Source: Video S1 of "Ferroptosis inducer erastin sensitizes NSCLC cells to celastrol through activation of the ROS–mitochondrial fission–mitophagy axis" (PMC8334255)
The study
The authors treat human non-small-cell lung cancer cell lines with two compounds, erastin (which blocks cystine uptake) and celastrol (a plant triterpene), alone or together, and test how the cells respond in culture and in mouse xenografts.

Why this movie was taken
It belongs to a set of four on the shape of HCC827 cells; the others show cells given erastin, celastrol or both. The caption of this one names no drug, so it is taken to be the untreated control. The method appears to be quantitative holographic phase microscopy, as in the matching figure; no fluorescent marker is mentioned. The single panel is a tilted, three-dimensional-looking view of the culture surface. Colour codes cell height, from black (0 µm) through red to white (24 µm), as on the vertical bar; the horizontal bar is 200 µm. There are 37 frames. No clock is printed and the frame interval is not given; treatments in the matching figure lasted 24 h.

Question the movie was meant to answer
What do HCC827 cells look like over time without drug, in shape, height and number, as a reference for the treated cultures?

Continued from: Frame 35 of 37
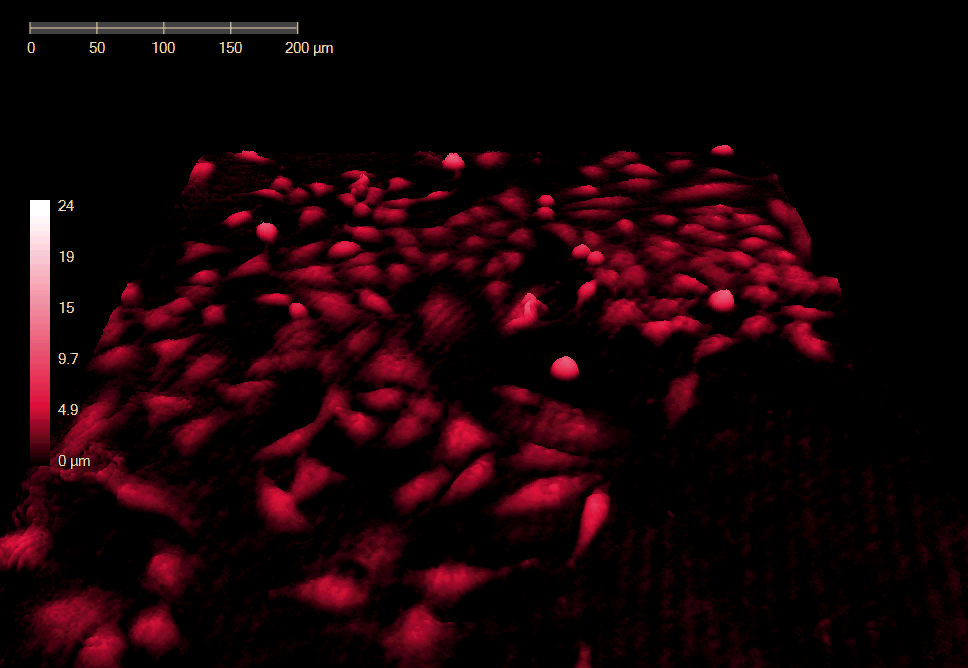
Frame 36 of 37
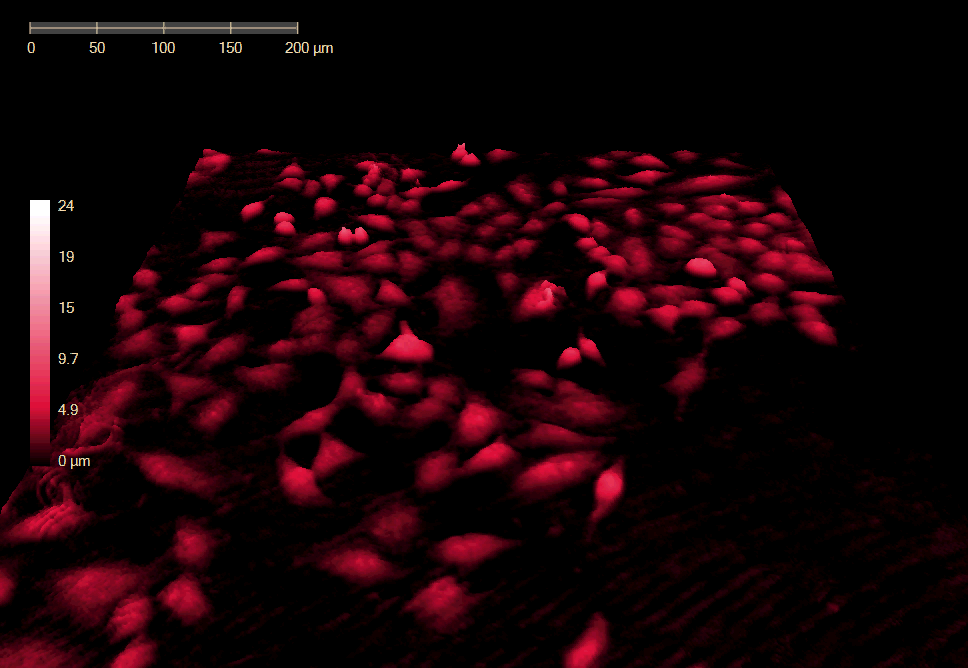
The population carries the latest burst of mitoses through to division, confirming that most of the cells that had just risen were mitotic. The sphere in the gap below the knobbly mass cleaves into two daughters within one frame. One is still domed while the other is already tapering, so sisters again regain their grip at different rates. The tall cells in the upper-left region and at the back likewise become pairs, and an oval cell beside the former, only modestly raised before, is now a tall doublet. The doublets beside the right-hand cluster sink into lower cells as they presumably respread.

Left of the gap, a broad, thin cell has drawn in and risen steeply but keeps pointed processes. It is probably caught partway through mitotic rounding, with cortical tension building before its last adhesions let go. Another cell rises inside the right-hand cluster.

The cell carrying the knobbly ridge looks broad again, which weakens my suggestion of shrinkage and favours attached debris.

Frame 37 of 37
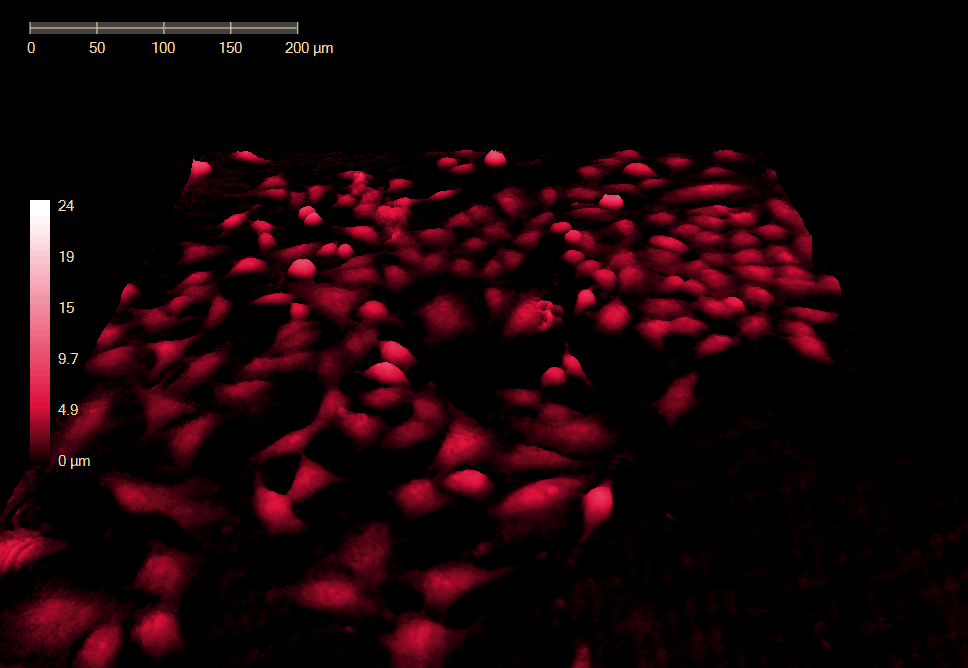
The population ends the movie still dividing. The steeply risen cell with pointed processes left of the gap was partway through mitotic rounding: it is now two tall, domed cells, so a cell can cleave within one frame of still showing processes. The doublets in the upper-left region and at the back sink into lower cells, while the sisters in the gap stay compact. The risen cell inside the right-hand cluster gives way to what looks like a low pair.

New cells enter the cycle's last steps. Another raised upper-left cell is now a doublet, and a tall dome appears nearby. Below the central ring, a spindle cell pulls in its tapered end and becomes a compact oval, perhaps starting to round.

The knobbly mass lies lower on its broad, intact cell, so debris remains likelier than death. As a presumed control, the culture shows mostly low, spread cells, brief mitotic height and rising number, without clear death.

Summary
The presumed drug-free HCC827 population grows by a repeated adhesion cycle. Cells spread on the surface, round up, divide, and rebuild their grip as two daughters. At frame 1, about 65–70 cells form loose groups, mostly low spindles and ovals peaking at roughly 4–7 µm. Divisions are already complete by frames 2–3 and are seen through to the last frame; the largest cluster of them is around frames 13–14, and a local group divides in the upper central cluster at frames 30–31. A mitotic cell typically becomes a smooth dome or sphere, about 10–13 µm high, then a doublet, then two flattening cells. Respreading takes from less than one frame interval to at least three. Seven daughters that could be followed from birth to their own division took about 19–25 frames. Actomyosin tension and integrin adhesions probably drive these shape changes, but neither is labelled. By frame 37 the clusters have grown and partly merged, while much of the right foreground stays empty. One knobbly mass, present from frame 19 to the end, appears whole within one frame, sits on an intact cell and is more likely debris than death.

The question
Largely answered in frame units. Without drug, as presumed, HCC827 cells are mostly low and spread, with spindle, oval or broad shapes (frames 1, 14, 33, 37). Height rises briefly, mainly around division: spheres and doublets in frames 14, 24 and 33 give way to flatter daughters in later frames. Cell number roughly doubles, from about 65–70 to about 135, with no clear death; the count levels off after about frame 28, at least partly because crowded cells merge in this view. Only 0–10 cells stand tall at any time. This is a useful reference: by the same measure, the culture given both drugs keeps about 80–90 cells while its tall, rounded cells rise from about 9 to about 50, whereas the erastin culture still roughly doubles. Growth per hour and mitotic duration remain unknown without a frame interval. A drug-free HCC827 subline doubles in about 20 h, not significantly different from its parent (PMC12582973), so one frame may be about an hour, but that is a guess. Perspective, overlap, edge errors and cells entering the view prevent exact counts, and the control identity is inferred.

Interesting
First, sisters tend to divide close together. The two daughters of the frame 2 division left of centre divide again about one frame apart (frames 24–25); the central pair from frames 6–7 divides about three frames apart (frames 26–30); and an outer pair at the right-hand cluster from frame 2 divides about three frames apart (frames 24 and 27). They may inherit the same levels of cell-cycle regulators; sister cycle times correlate in a colon cancer line (PMC6299096). Confidence is moderate with so few pairs. Full lineage tracking with a FUCCI reporter, comparing sisters with unrelated neighbours, would test it. Population-wide bursts are weaker: apart from frame 13, tall-cell numbers vary about as chance predicts, and an uneven frame interval could explain that one.

Second, sisters can respread at different rates (frames 35–36). They may inherit adhesions or retraction fibres unequally, or meet different neighbours. I am fairly confident of the difference, but not its cause. Live paxillin and actin imaging on micropatterns would separate these explanations.

Third, clusters fill largely by division in place, while the right foreground stays mostly empty, although one cell leaves the right-hand cluster for it between about frames 28 and 37. Cell–cell cohesion or a less adhesive surface could limit dispersal. Confidence is moderate, because very thin cells may go undetected. Tracking on uniformly coated surfaces, with and without E-cadherin blockade, would test it.

